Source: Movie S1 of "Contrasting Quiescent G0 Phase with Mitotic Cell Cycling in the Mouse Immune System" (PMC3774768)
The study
The authors use Fucci, a pair of fluorescent cell-cycle probes, to follow quiescence and proliferation in cultured cells and in immune cells of transgenic mice.

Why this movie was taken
It belongs to the cultured-cell part. NMuMG cells (normal murine mammary gland line) stably expressing Fucci were grown on a glass-bottom dish to confluence, where contact inhibition arrests proliferation. The monolayer was scratched, and imaging on an LCV100 microscope began one hour later. Red nuclei carry mKO2-hCdt1(30/120), a marker of G1 and G0; green nuclei carry mAG-hGem(1/110), a marker of S/G2/M; nuclei with both are at the G1/S transition. The grey image is probably transmitted light (not stated). One wide field is shown; faint vertical seams suggest joined tiles (not stated). Images were taken every 19 min, but the movie keeps one every 114 min, for about 85 h. The printed clock gives weekday and time (Mon 13:28 to Fri 03:09). No scale bar is visible.

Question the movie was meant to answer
After the scratch, do nuclear colour and brightness change, in which cells, and when?

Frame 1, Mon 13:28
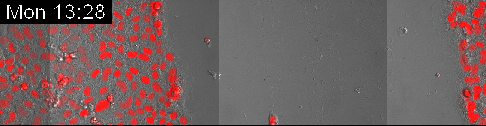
NMuMG cells form a mammary epithelial sheet in which contact with neighbours restrains both growth and movement. The scratch removes that contact along two facing edges, so cells there can spread, migrate and perhaps re-enter the cycle. Fucci reads out the last of these through protein destruction. From other work, SCF-Skp2 degrades the Cdt1 fragment once S phase begins, while APC/C-Cdh1 degrades the Geminin fragment in G1 and G0. A cell leaving arrest should therefore gain mAG-hGem and lose mKO2-hCdt1.

One hour after wounding, the sheet still looks arrested: essentially every visible nucleus carries mKO2-hCdt1, and I see no clear mAG-hGem nucleus, even among the edge cells. The marker alone cannot separate G0 from G1, but confluence makes G0 likely. Because mKO2-hCdt1 is stable in both, it probably builds up during long arrest, so brightness may hint at time since the last division. Nuclei do vary in intensity, though the dimmer ones on the far left may partly reflect tile illumination.

The gap is almost bare, holding only scattered rounded bodies, probably detached or damaged cells. Both margins remain ragged, with rounded cells at places and no broad advance yet. Any wound signal has not visibly reached the cell-cycle machinery.

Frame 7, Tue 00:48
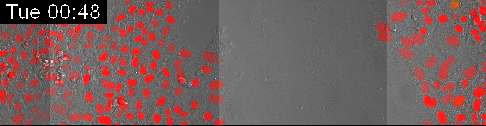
The cells have answered the wound first by moving and only later, in a few cases, by starting to leave arrest. From the first hours, edge cells on both sides spread and crawl into the gap, with their followers still close behind. The advance is uneven, and the upper part of the left margin lags. With no mAG-hGem-only nuclei or clear mitoses visible, migration and spreading probably account for the closure so far.

Many leading nuclei become broad and pale without gaining mAG-hGem. Flattening probably thins the mKO2-hCdt1 signal, so the earlier idea that brightness reflects time since division is unreliable at the edge.

The first mixed-marker nucleus appears at 22:54 behind the right front, and by 00:48 there are two, one of which was a bright mKO2-hCdt1 nucleus two hours earlier. Roughly 10 to 12 h after scratching, APC/C-Cdh1 is probably switching off there as cells approach S phase. The delay fits G0 cells having to rebuild cyclin-CDK activity.

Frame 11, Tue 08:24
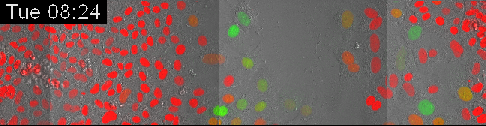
The wound has now pushed a zone of edge cells out of arrest and into S phase. The pioneer behind the lower right front shows the sequence: its nucleus carries both markers at 00:48, mKO2-hCdt1 fades over the next six hours, and by 08:24 the nucleus is enlarged and essentially mAG-hGem only. That order fits APC/C-Cdh1 switching off first, then SCF-Skp2 clearing the Cdt1 fragment as replication proceeds. A pair of touching nuclei nearby shifts together, perhaps one binucleate cell sharing a cytoplasm.

The left front follows from 02:42, and by 08:24 many of its leading cells are mixed or mAG-hGem positive while still advancing, so migration does not exclude cycling. The dense sheet behind stays almost wholly mKO2-hCdt1 positive, which suggests that lost contact and spreading, perhaps through YAP, license entry more than a diffusible signal. Yet several right-front cells remain mKO2-hCdt1 positive, so edge position alone is insufficient. I see no clear division, so closure still relies on movement.

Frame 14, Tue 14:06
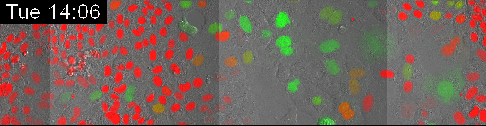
The first responders now complete the cycle, so division begins to add cells about a day after scratching. At 12:12 several left-front cells carry granular mAG-hGem throughout their bodies, as expected when the nuclear envelope breaks down in mitosis. By 14:06 most of that lower cluster has lost it, and only faint mKO2-hCdt1 nuclei lie nearby, probably daughters in which APC/C has destroyed Geminin and the Cdt1 fragment is just reaccumulating. Division itself falls between frames. The two fronts have meanwhile met across most of the gap, largely by migration, although a smooth patch low in the gap still looks bare or only thinly covered.

Entry continues behind the edge: one pale mKO2-hCdt1 nucleus in the left sheet becomes mixed by 12:12. On the right, the touching pair turns mAG-hGem only in synchrony while crossing the gap, supporting a shared cytoplasm.

A few cells deep in the left sheet, beside the debris patch, also reach mAG-hGem. The arrested interior is therefore less uniform than I described; local loosening there may relieve contact inhibition.

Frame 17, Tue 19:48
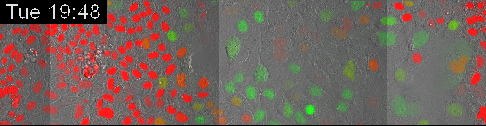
The first dividing cells are now starting a second round, while recruitment from arrest continues behind them. Where the left-front cluster lost mAG-hGem, several small, faint mAG-hGem nuclei appear by 16:00 and become more numerous and brighter by 19:48. The rise argues against leftover Geminin. If these are daughters, as their place suggests, they crossed G1 within a few hours with little mKO2-hCdt1. Perhaps they inherited enough mitogenic signalling and CDK activity to skip the slow exit from G0, so arrested cells build up far more Cdt1 fragment than cycling ones.

Mitosis itself now shows. In the wound at 16:00, rounded cells without either marker stand together, two of them joined in a figure-eight, as expected of sisters just separated after APC/C has destroyed Geminin. On the right, another cell is rounded on thin retraction fibres with mAG-hGem throughout, so it is at an earlier stage, and its signal is gone by 17:54.

In the left sheet, one mKO2-hCdt1 nucleus turns mixed and then mostly mAG-hGem over about six hours. Its bright neighbours stay arrested, so release remains cell by cell. The mAG-hGem cells beside the debris lose their signal by 16:00, probably by dividing.

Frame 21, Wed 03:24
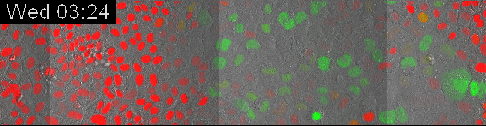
Proliferation is now concentrated in the repopulated wound, where cells cycle out of step, while recruitment from the left sheet thins. Granular mAG-hGem bodies in the lower wound lose their signal between 21:42 and 23:36, consistent with mitosis, as mAG-hGem brightens in cells above them. By 03:24, pale mKO2-hCdt1 nuclei have replaced most mixed and mAG-hGem cells along the left sheet's margin. These are probably daughters in early G1, with little Cdt1 fragment yet rebuilt. The bright interior barely changes; one low margin nucleus is mixed from 21:42 to 01:30 but is not seen at 03:24.

On the right, two touching mAG-hGem nuclei give way at 01:30 to one rounded, mAG-hGem-filled body. By 03:24 its signal is gone and a broad, very faint mKO2-hCdt1 patch lies in its place, so a binucleate cell has probably entered and left mitosis rather than detached.

A giant cell nearby turns from mixed to mAG-hGem with signal in its cytoplasm for over seven hours, yet its lobed nucleus stays distinct and brightens. Its envelope is therefore probably intact and the cell in S/G2. Diffuse Geminin alone does not prove division; its prompt loss is stronger evidence.

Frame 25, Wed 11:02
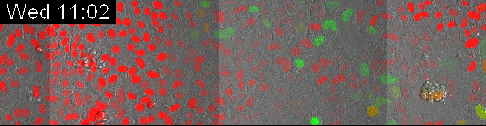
Most second-round cells have now divided, and their daughters are lingering in G1, so proliferation in the healed wound is ebbing. About 30 mAG-hGem nuclei fill the wound at 03:24 and 05:19, but only about 10 remain at 11:02, while small, pale mKO2-hCdt1 nuclei multiply and slowly brighten. Earlier daughters seemed to regain mAG-hGem within hours. A longer G1 suggests contact inhibition is returning with crowding, though partial synchrony could also produce this wave, and mKO2-hCdt1 cannot yet say G0.

Withdrawal is uneven. Cells toward the upper right of the wound still carry mAG-hGem, and one lower nucleus moves slowly from mostly mKO2-hCdt1 to mixed. A compact nucleus beside it has kept very bright mAG-hGem since Tue 16:00 while its neighbours divided, which suggests G2 arrest. The left interior stays arrested.

On the right, the giant cell loses mAG-hGem by 05:19. Separately, several large, lobed mKO2-hCdt1 nuclei condense where the rounded binucleate cell had been and brighten until 09:07, so its mitosis probably ended without proper division. NMuMG cells given etoposide similarly mis-segregate into fragmented G1-marked nuclei (PMC3277280), although no drug acts here. By 11:02 a shrunken, granular body lies there, so this cell has probably died.

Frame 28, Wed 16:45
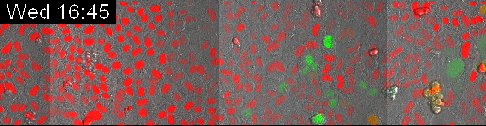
The healed wound is settling back toward arrest. The last cells along the left sheet's margin lose mAG-hGem by 16:45, presumably by dividing, and mKO2-hCdt1 nuclei now fill most of the wound and grow brighter. Crowded daughters are therefore probably prolonging G1, perhaps entering G0. A few dim mixed and mAG-hGem nuclei show that entry persists at a low rate. The left interior stays arrested, including pale nuclei that do not brighten.

Death now accompanies growth. Shrunken, refractile mKO2-hCdt1 bodies appear one by one in the wound and right sheet from 12:56. In other epithelia, crowding extrudes live cells, which then die (PMC12571905), but damage or imaging stress could also kill them.

Some cells do not progress normally. The lower mixed nucleus, mixed since 05:19, reaches its most even balance at about 12:56 and by 16:45 leans back toward mKO2-hCdt1, so its G1/S transition is probably stalling. The compact mAG-hGem cell nearby rounds up and turns granular from 14:50 without losing its signal, which fits failing arrest or early death better than a normal mitosis. On the right, a giant cell's diffuse mAG-hGem resolves into one very large nucleus, probably polyploid, so here too cytoplasmic Geminin precedes a clear nucleus rather than division.

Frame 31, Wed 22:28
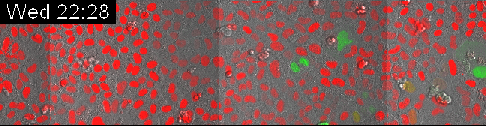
Most of the healed wound is sinking deeper into G1 or G0, while a few cells still pass G1/S. By 20:33 the small mAG-hGem nuclei low in the wound have largely lost signal, probably by dividing, and surrounding mKO2-hCdt1 nuclei brighten. Yet one mixed nucleus becomes mAG-hGem in about four hours; the mAG-hGem nucleus now beside it was already there, so they are not new sisters. A pale lobed nucleus above follows the same path.

The apparently stalled lower nucleus instead loses mAG-hGem, almost fully by 18:39, and returns to mKO2-hCdt1 alone after some 12 hours mixed. APC/C-Cdh1 has probably been reactivated, perhaps by a CDK inhibitor such as p21, so the mixed state does not guarantee S phase. The compact cell nearby stays rounded, granular and mAG-hGem positive, over 30 hours after it first turned, and is probably dying from S/G2 arrest.

On the right, the giant mAG-hGem nucleus disperses by 18:39, its signal vanishes by 20:33, and two broad, very faint nuclei in its place are mixed by 22:28. A faulty division or slippage could explain this. Two ordinary mKO2-hCdt1 nuclei nearer the wound also become mixed. Shrunken bodies continue to appear.

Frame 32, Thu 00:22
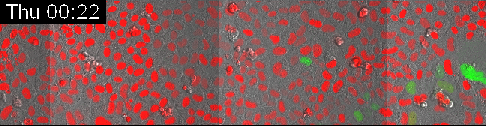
Cycling is now confined to a few cells, while the rest of the healed wound and the left interior stay in G1 or G0. The two broad, faint nuclei left by the giant cell's mitosis on the right gain mAG-hGem together, one now largely without mKO2-hCdt1. They are entering S phase only about four hours after appearing, so they barely pause in G1. Their near-synchrony suggests sisters or nuclei sharing a cytoplasm, despite probable aneuploidy. Two ordinary cells nearer the wound shift the same way, one mostly mAG-hGem already, but they come from fully labelled mKO2-hCdt1 nuclei, so G1/S entry is not limited to abnormal cells. A mixed nucleus low in the wound also becomes mAG-hGem.

Elsewhere cells leave the cycle. The pale lobed cell, its mAG-hGem spread through the body at 22:28, has lost it by 00:22, as has one of the two neighbouring mAG-hGem nuclei. APC/C has probably destroyed Geminin at mitosis, although normal division is unproven in the lobed cell.

At the far right, another giant cell, already mAG-hGem positive at the edge of view at 18:39, moves farther in. Its large, strongly labelled nuclear lobes lie within a broad, faintly labelled cytoplasm, so it is probably in S/G2.

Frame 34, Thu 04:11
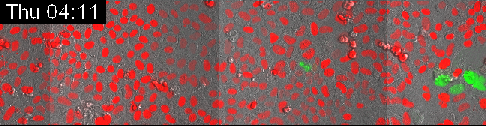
Cycling is shrinking to a few cells, many of them abnormal, while the rest of the sheet stays in G1 or G0. The far-right giant cell still holds strong mAG-hGem in large, joined nuclear lobes, with a faint haze in its broad cytoplasm. APC/C therefore remains off, and the lobes look like one polyploid or multinucleate cell, probably in S/G2.

The two nuclei left by its neighbour become mAG-hGem only by 02:17 and both remain at 04:11, one bright and granular. The two ordinary cells nearer the wound also become mAG-hGem only by 02:17, but have lost it by 04:11, one leaving a faint granular body with a bright rim. This prompt loss, some six to eight hours after each became mixed, resembles the timing of the first responders and fits ordinary mitosis, although no daughters are clear yet.

Low in the wound, the last mAG-hGem nuclei also lose signal, perhaps by dividing. Another, higher up, becomes ragged, consistent with mitosis or fragmentation. Rounded mKO2-hCdt1 bodies gather into chains, probably shed dying cells sticking together above the sheet.

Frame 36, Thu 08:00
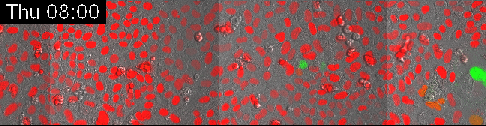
Nearly all of the sheet is now in G1 or G0, and clear new G1/S entry comes mainly from abnormal cells at the sparse right side. Two groups of lobed nuclei there carry only mKO2-hCdt1 at 04:11, then all become mixed by 06:06 and more strongly so by 08:00. Because they shift together around one granular patch, they are probably nuclei of a single multinucleate cell, whose shared cytoplasm would switch off APC/C-Cdh1 in every nucleus at once; older debris may add to the patch. A large nucleus nearby also becomes mixed.

Where the two ordinary cells lost mAG-hGem, three small, very pale mKO2-hCdt1 nuclei appear at 06:06 and strengthen by 08:00, as expected of daughters in early G1.

The two remaining mAG-hGem nuclei from the neighbouring giant's lineage lose signal by 08:00, one after spreading through a broad, granular body, and one broad, very faint mKO2-hCdt1 nucleus now lies nearby. That fits mitotic Geminin destruction with division or slippage. The far-right giant keeps strong mAG-hGem as its lobes rearrange into a smoother mass.

In the wound, the ragged mAG-hGem body persists and becomes compact, which weakens my suggestion of ordinary mitosis. A faint mAG-hGem nucleus and a mixed one beside it suggest residual cycling there.

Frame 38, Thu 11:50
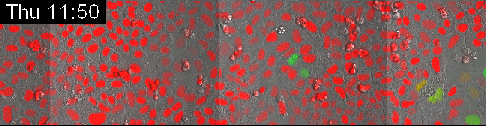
The last S-phase entries run to completion, while almost all of the sheet stays in G1 or G0. In the probable multinucleate cell on the right, mKO2-hCdt1 fades as mAG-hGem builds. By 11:50 the lower lobes are mostly mAG-hGem while the upper group lags, so if they share a cytoplasm, Cdt1 clearance is not perfectly uniform: each nucleus may start replicating at its own time. The large nucleus nearby becomes mAG-hGem only.

Several broad, pale mKO2-hCdt1 nuclei lie at 09:55 near where the giant's descendants lost mAG-hGem, and two are mixed by 11:50 while another stays pale mKO2-hCdt1. They are probably that lineage's progeny, which again suggests a very short G1. Sparse neighbours there may help sustain cycling.

In the wound, a mixed nucleus turns mAG-hGem within four hours, and a faint mAG-hGem neighbour fades. The ragged mAG-hGem body smooths into an elongated nucleus, so it was probably a living S/G2 cell rather than a fragmenting one.

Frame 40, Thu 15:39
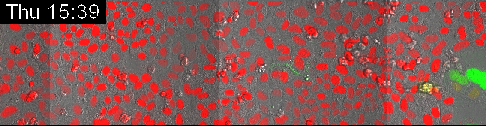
The wound loses its last cycling cells, while the sparse far right still enters S phase. In the wound, the elongated mAG-hGem nucleus breaks into ragged strands and specks by 13:44, which persist but thin by 15:39. Mitotic destruction should clear Geminin throughout a cell, so fragmentation is likelier, and I was probably too quick to call that nucleus healthy. Its rounder neighbour, mAG-hGem only at 11:50, also loses its signal by 13:44. A very faint mKO2-hCdt1 nucleus is just visible beside the strands at 15:39, so this cell may have divided, although it could have contributed to the strands. I then see no clear S/G2 nucleus in the wound or left interior.

On the right, the probable multinucleate cell collapses into a refractile, granular mass carrying both markers, then shrinks. Death around S phase fits better than mitosis, since mKO2-hCdt1 remains; replication stress in an abnormal genome may contribute.

At the sparse far right, entry continues. A touching pair goes from mixed to mAG-hGem only, probably the pale nuclei seen earlier, while two neighbouring nuclei shift from mostly mKO2-hCdt1 to more evenly mixed. The giant's bright mAG-hGem lobes move farther into view, with no sign of Geminin destruction.

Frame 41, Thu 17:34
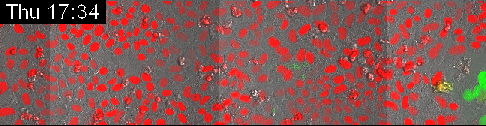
Active cycling is now confined to the sparse far-right cells, where S phase advances in nuclei that entered earlier. The touching pair stays together as it shifts along the giant, and its mAG-hGem brightens, as expected while APC/C-Cdh1 stays off and Geminin accumulates through S/G2. One of the two mixed nuclei, still in view beside the pair, leans further toward mAG-hGem, so SCF-Skp2 is probably clearing its Cdt1 fragment. The giant's lobes remain intensely mAG-hGem positive as they move partly out of view, so its fate is harder to follow.

The collapsed multinucleate cell remains a granular mass with both signals and no emerging daughters, which strengthens the case for death. Its markers probably persist because proteolysis has failed, with possible autofluorescence, so they no longer report cycle phase. In the wound, the fragmented mAG-hGem strands dim but persist, as debris should. Several small, very pale mKO2-hCdt1 nuclei now stand out beside them, probably daughters of the rounder cell, or of the faint mAG-hGem cell that faded earlier, rebuilding the Cdt1 fragment in early G1. Surrounding cells and the left interior stay in G1 or G0.

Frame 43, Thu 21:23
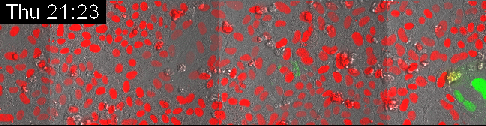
The far-right abnormal cells are still held in S/G2, while the rest of the sheet remains in G1 or G0. The mixed nucleus beside the touching pair becomes mAG-hGem only by 19:28, fitting continued clearance of its Cdt1 fragment as replication proceeds. By 21:23 two dimmer, elongated mAG-hGem nuclei lie next to the giant. They are probably the pair, reshaped as the giant shifts against them, though I cannot exclude the third nucleus being one of them.

The giant returns to view as one large, smooth mAG-hGem mass with a haze in its broad cytoplasm. Whenever in view it has carried Geminin, for about 27 hours since Wed 18:39 and without visible division, which suggests a prolonged S/G2 or G2 arrest. Repeated endocycles would normally require Geminin to fall periodically.

The dead multinucleate cell's remains become more compact against an mKO2-hCdt1-positive neighbour. In the wound, the mAG-hGem strands persist and rearrange at nearly constant total signal, as slowly cleared debris would, while the pale mKO2-hCdt1 nuclei beside them gain signal as they stay in G1.

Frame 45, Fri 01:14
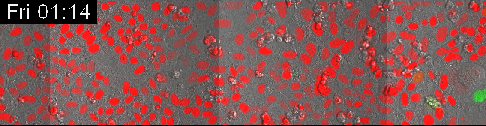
The far-right giant finally leaves S/G2, at least 28 hours after mAG-hGem was first seen in it. At 23:18 mAG-hGem spreads through its broad, granular body, consistent with nuclear envelope breakdown, and by 01:14 the signal is gone and several large, very pale mKO2-hCdt1 nuclei occupy the same place. APC/C has probably destroyed Geminin, and the Cdt1 fragment is only starting to reaccumulate. Several nuclei with no clear cell boundaries suggest mitosis without proper cytokinesis, by slippage or multipolar segregation, so the long delay was not a permanent arrest.

The touching pair beside it keeps mAG-hGem, though one nucleus is now mostly out of view. Because it survived the giant's Geminin loss, the pair probably belongs to a separate cell.

Entry is not wholly confined to these cells: a nucleus left of the giant becomes mixed by 01:14, as does one at the upper right edge. In the wound, the mAG-hGem strands nearly vanish, as expected of debris, while surrounding cells stay in G1 or G0.

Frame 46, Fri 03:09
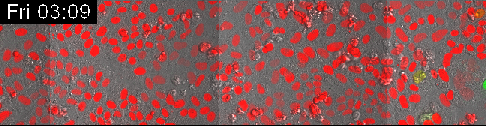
The healed sheet ends the movie back in G1 or G0, with only a few cells at its sparse right side still cycling. The nucleus left of the giant shifts from mostly mKO2-hCdt1 to evenly mixed as mAG-hGem rises, so APC/C-Cdh1 is probably staying off as it approaches S phase. The upper right edge nucleus remains mixed without a clear advance.

The giant's new nuclei strengthen in mKO2-hCdt1 and regain no mAG-hGem, which supports mitotic exit into G1 rather than bleaching or loss of the cell. Only one mAG-hGem nucleus of its neighbouring pair is still in view, so the pair's fate is unknown.

In the right sheet, refractile mKO2-hCdt1 bodies regroup while many intact nuclei around them barely move, fitting shed, dying cells lying loosely above the monolayer. The dead multinucleate cell's remains drift and pale.

Overall, the wound released arrest locally and transiently: migration first, then one or two rounds of division, then renewed arrest, probably through crowding.

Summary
Contact inhibition holds the confluent NMuMG sheet in G1 or G0. At Mon 13:28 every clearly labelled nucleus carries mKO2-hCdt1. Scratching removes neighbours along two edges, and cells there first spread and crawl into the gap. The first mixed nucleus appears at 22:54, roughly 10 h after the scratch, and by Tue 08:24 many leading cells have gained mAG-hGem, as expected when APC/C-Cdh1 switches off and SCF-Skp2 then clears the Cdt1 fragment. The fronts meet across most of the gap by Tue 14:06, largely by migration, as the first mAG-hGem cells lose their signal; a rounded doublet at 16:00 supports division. Probable daughters start a second round within hours, and mAG-hGem nuclei are most numerous, about 30 in the wound, from Wed 03:24 to 05:19. As the wound crowds, they fall to about 10 by 11:02, and new nuclei stay mKO2-hCdt1 positive and brighten, probably because contact inhibition returns. From Thu 00:22 cycling is confined to a few cells, many abnormal. At Fri 03:09 nearly the whole sheet is back in G1 or G0.

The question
The movie answers this clearly for marker identity and only partly for brightness. Edge and gap cells switch from mKO2-hCdt1 through mixed to mAG-hGem between Mon 22:54 and Tue 19:48, then return to mKO2-hCdt1 from Tue 14:06 onward, mostly by Thu 00:22. Most of the left interior never switches, apart from a few cells beside debris. Post-mitotic nuclei begin pale, and the typical mKO2-hCdt1 brightness in the wound rises about 1.6-fold from Wed 11:02 to Fri 03:09, while the interior stays roughly level. That fits mKO2-hCdt1 accumulating during long arrest, so brightness may separate G0 from cycling G1. However, the brightest nuclei saturate the display, flattening and uneven tile illumination also alter brightness, and no independent G0 marker is shown. Endogenous Cdt1 was lower in spontaneously quiescent human cells than in G1 (PMC5608403), so the fragment should not be read as the whole protein.

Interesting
First, second-round cells regain mAG-hGem within hours with little mKO2-hCdt1, whereas the first responders took about 10 h or more. Mothers may pass on mitogenic memory; in human cells, those finishing mitosis with residual CDK2 activity go straight into another cycle (PMC5608403). I am moderately sure, because lineages are hard to follow at 114 min. Tracking the original 19 min frames with a CDK2 sensor would test it.

Second, giant cells on the sparse right side keep cycling late. One carries mAG-hGem for at least 28 h, then yields several pale mKO2-hCdt1 nuclei by Fri 01:14. A binucleate cell rounds up at Wed 01:30 and leaves only large lobed nuclei before collapsing. This suggests mitotic slippage or failed cytokinesis, with polyploidy perhaps weakening arrest, although low density could sustain cycling instead: two ordinary cells nearby also enter late and leave pale, daughter-like nuclei by Thu 06:06. NMuMG cells can mis-segregate or endoreplicate under etoposide (PMC3277280), so the line tolerates such failures, but the cause here is unknown. Histone and membrane markers, DNA content and density-matched diploid controls would help.

Third, two cells in the wound stall outside G0. One nucleus stays mixed for about 12 h from Wed 05:19, then returns to mKO2-hCdt1 alone by 20:33; APC/C-Cdh1 reactivation before S phase could explain it. A compact nucleus keeps bright mAG-hGem from Tue 16:00 to Wed 22:28 while neighbours divide, rounding and turning granular without Geminin loss, as in G2 arrest followed by death. I am cautious, as these are single cells; PCNA imaging with a p21 reporter would test both.

